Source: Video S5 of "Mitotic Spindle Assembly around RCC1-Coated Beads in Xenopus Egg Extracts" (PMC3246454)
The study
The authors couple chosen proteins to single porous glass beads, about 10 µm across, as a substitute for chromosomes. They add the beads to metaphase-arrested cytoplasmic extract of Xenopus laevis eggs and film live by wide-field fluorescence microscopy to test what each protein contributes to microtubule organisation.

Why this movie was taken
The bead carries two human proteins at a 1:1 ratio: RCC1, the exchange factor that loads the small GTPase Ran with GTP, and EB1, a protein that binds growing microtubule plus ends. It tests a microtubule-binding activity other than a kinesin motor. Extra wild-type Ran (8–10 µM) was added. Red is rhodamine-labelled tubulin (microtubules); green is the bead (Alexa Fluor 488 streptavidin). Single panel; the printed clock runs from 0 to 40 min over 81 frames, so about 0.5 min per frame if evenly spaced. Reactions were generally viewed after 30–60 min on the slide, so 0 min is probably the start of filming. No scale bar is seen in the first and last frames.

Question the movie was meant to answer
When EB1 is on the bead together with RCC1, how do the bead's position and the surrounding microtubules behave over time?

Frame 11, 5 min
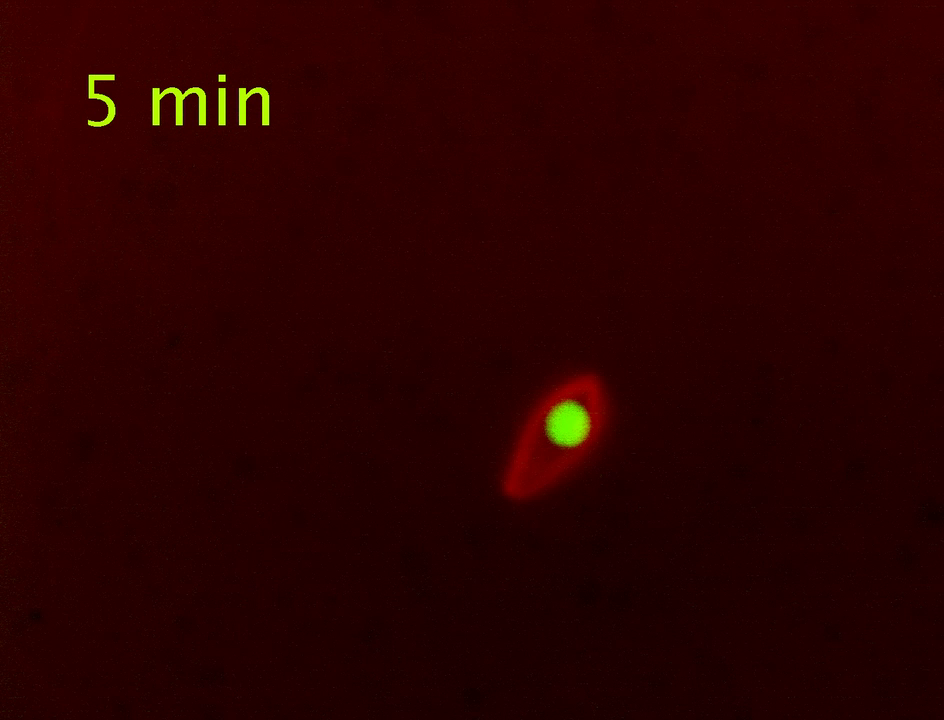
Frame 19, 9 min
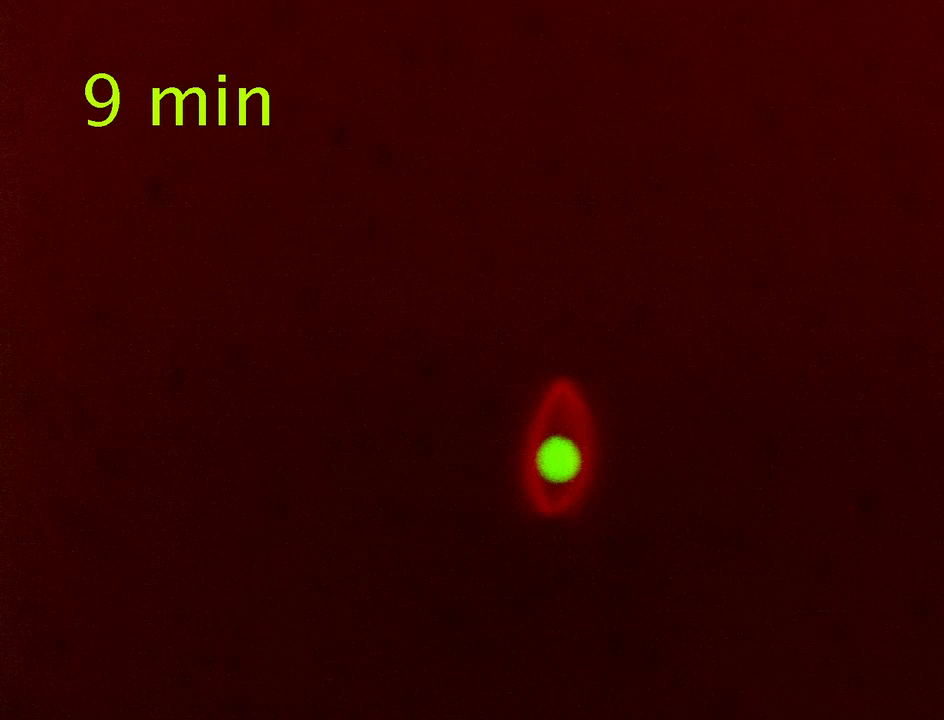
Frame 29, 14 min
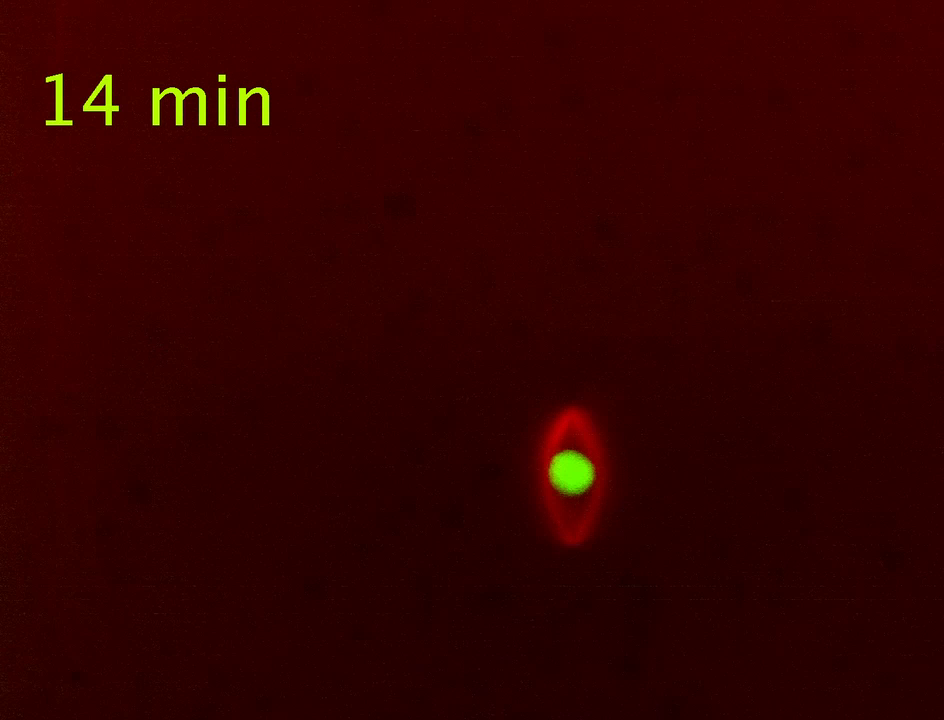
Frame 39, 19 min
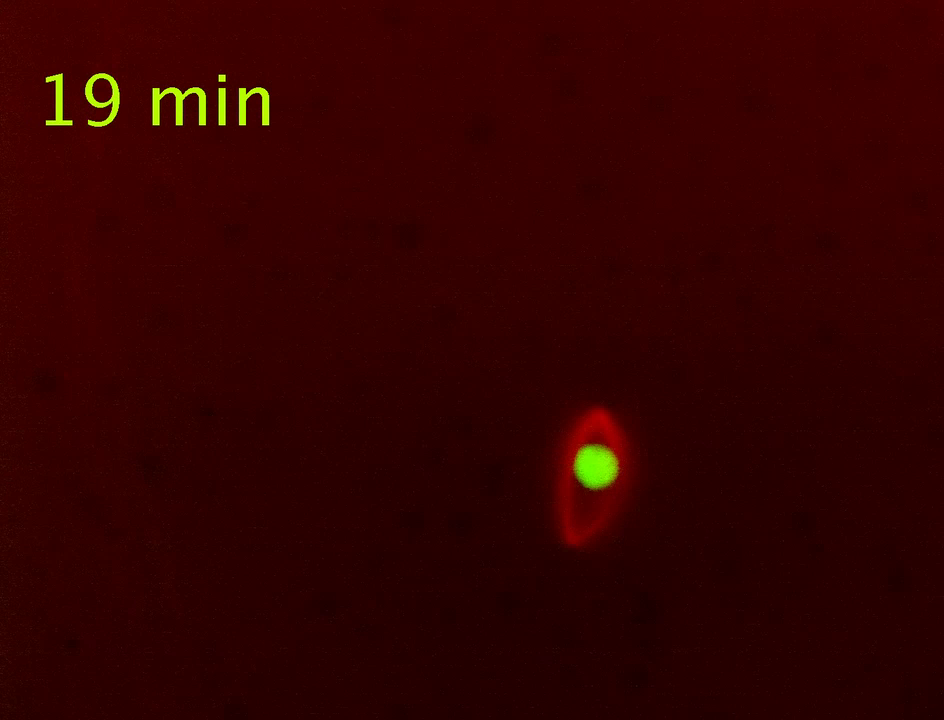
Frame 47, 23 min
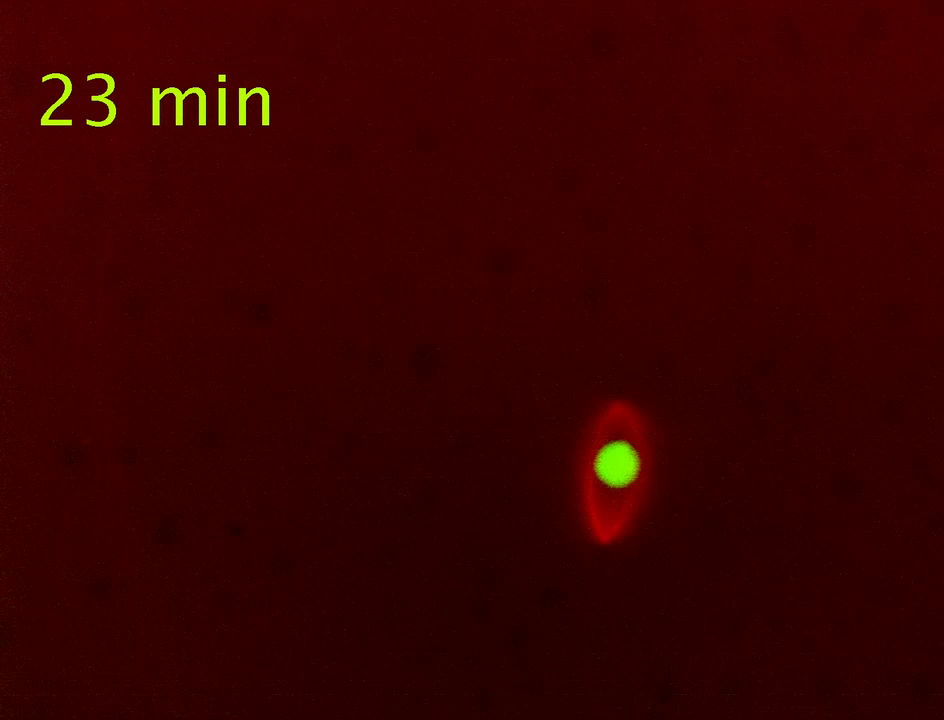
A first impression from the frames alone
The pole the bead is leaving is usually the tubulin-brighter one, about a quarter cycle behind bead position: a possible delayed feedback that drives the oscillation. Seen: in most sweeps the pole behind the moving bead looks brighter. This holds for the initially blunter pole at frames 7, 21, 35 and 47 and for the initially sharper pole at frames 14, 28-30, 42 and 53. Established: inertia is negligible for a 10 µm bead in extract, so a simple centring force with drag would bring it to the middle without overshoot; repeated overshoot needs a memory or an active instability. Inference: the roughly 2 min lag of pole tubulin is close to a quarter of the 6-8 min cycle. RanGTP near the visited pole could add microtubules that later push the bead away, or shift motor balance. The notes report the lag but do not link it to the overshoot. Main caution: the trailing half also tapers, so converging walls raise signal per area without new polymer. The pole left at 33 min also stays brighter at 36-38 min while the bead is almost still.

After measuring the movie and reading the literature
Microtubules pile up late behind an oscillating bead
In two of three films of a bead swinging inside a small spindle (clearly, and weakly in the third), microtubule signal gathers at the end the bead has just visited about 1–2 minutes late, so the bead usually moves away from the brighter end; whether this delay drives the swing is untested.

The causal test, displacing the bead and timing the microtubule response, cannot be run on these films. What follows is a correlation.

A bead carrying RCC1 makes RanGTP, which promotes microtubule assembly around it. It swings from pole to pole, and the authors propose that growing microtubules push an unattached bead. A bead in thick cytoplasm has no inertia, so repeated overshoot needs a memory or an active instability. The first reader proposed that tubulin supplies it.

The observation holds. Pole tubulin alternates with the bead while the total stays constant within 3% in this movie. Integrated signal lags bead position by about 1 min, brightness per area by 2 min, in a 7 min cycle. The pole being left is richer at 12 or 13 of 13 crossings, depending on the pole zone, and at all 9 where the difference exceeds 0.05. The quarter cycle is true for brightness only.

The main worry was that converging walls brighten a tapered end. A uniformly bright rim on the same outlines gave less than half the asymmetry and no trailing preference. Focus, bead masking and saturation do not account for it.

An RCC1-only bead in Video S1 repeats it, at 9 of 10 crossings, with the same lags. A second, in Video S4, shows the lag but only weak coupling to motion (2 of 3 crossings, 8 of 11 after detrending). EB1 therefore seems unnecessary. The stationary beads are imperfect negatives: chromatin shows a zero-lag correlation from slow drift or shared geometry, and R203K a small lagged one, partly tied to focus.

For the mechanism, a response driven by bead position and relaxing over about 2 min describes the tips better than drag, but wall-only signal slightly favours drag and per-area signal does not show the expected decay. The fitted pair of links reproduces the period, partly by construction. Microtubules in extract spindles live 16-20 s, so a 2 min memory would have to lie in nucleators, branching or sorting; that is inference. At frames 71-72 asymmetry persists while the bead is nearly still. A passive wake would look the same.

The paper's Figs 3B and 4D plot only bead position and spindle length, and Fig 3C already shows microtubules trailing a bead in a monopole. A lagged shift of pole tubulin in oscillating bipolar spindles was not found there, in any other figure, or in ten searches. The lag is solid in two beads; feedback is a testable proposal.

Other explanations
1. Passive wake: polymer fills in behind a bead moved by something else; same phase, cannot be excluded here. 0.4.
2. Drag or displacement of microtubules by the bead. For: wall-only fit (0.75 v 0.68). Against: pole signal lags rather than leads or matches position. 0.2.
3. Pushing against a fixed density near each pole (authors' picture). Pole signal is not fixed in the two clear beads, so not the whole story: 0.2; as part of the force, likely.
4. Tapering walls. For: outline asymmetry follows the bead (lag 0.25 min) and a uniform rim reproduces 46% of the real sd in the main movie and 38% in S1 left. Against: wrong phase, chance trailing counts (28/48, 25/47). Not run on S4 left. Sole cause 0.07.
5. Tilt or defocus. For: sharpness varies with asymmetry (r -0.47 main). Against: regression on sharpness leaves 0.71 of 0.77 (main) and 0.58 of 0.58 (S1 left). Matters in R203K. 0.07.
6. Bead masking or bleed-through. Against: zones with no overlap give the same lag. Shared midpoint coupling is shown by the zero-lag correlation in the chromatin bead; it would shorten, not create, the lag (inference). 0.05.
(Probabilities overlap; not exclusive.)

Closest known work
Nearest: PMC3246454 (opened, source). Same beads, oscillation, pushing and trailing microtubules in a monopole. Left as new: in bipolar spindles the pole signal itself rises and falls with each visit, with a measured 1-2 min lag.
PMC5814149 (opened, keyword passages): RanGTP-limited autocatalytic nucleation, fixed source, no oscillation; microtubule lifetime 16-20 s.
PMC10284841 (opened, keywords): branching nucleation near chromosomes; no match to oscillation.
PMC2664963 and PMC3864359 (opened, keywords): no match to oscillation.
PMC4742958, PMC4664287, PMC11297845 (abstracts only): oscillations with kinetochores, chromokinesins or cortical pullers; other machinery.

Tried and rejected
Unmasked half integral: biased by the bead, not used. Focus as driver: regressed out, little change in the two clear beads. Frames 1-10 show a steep fall in total tubulin. S1 left saturates up to 4.7% of pixels until frame 29; frames 21 on give lag 1.0-1.05 min. S4 left whole length gave lag 4.0 min, r 0.46, with failed segmentation late; only frames 1-66 used. Stationary beads as clean negatives: rejected, see repeats. Wall-only and per-area model fits do not favour the simple relaxing response.

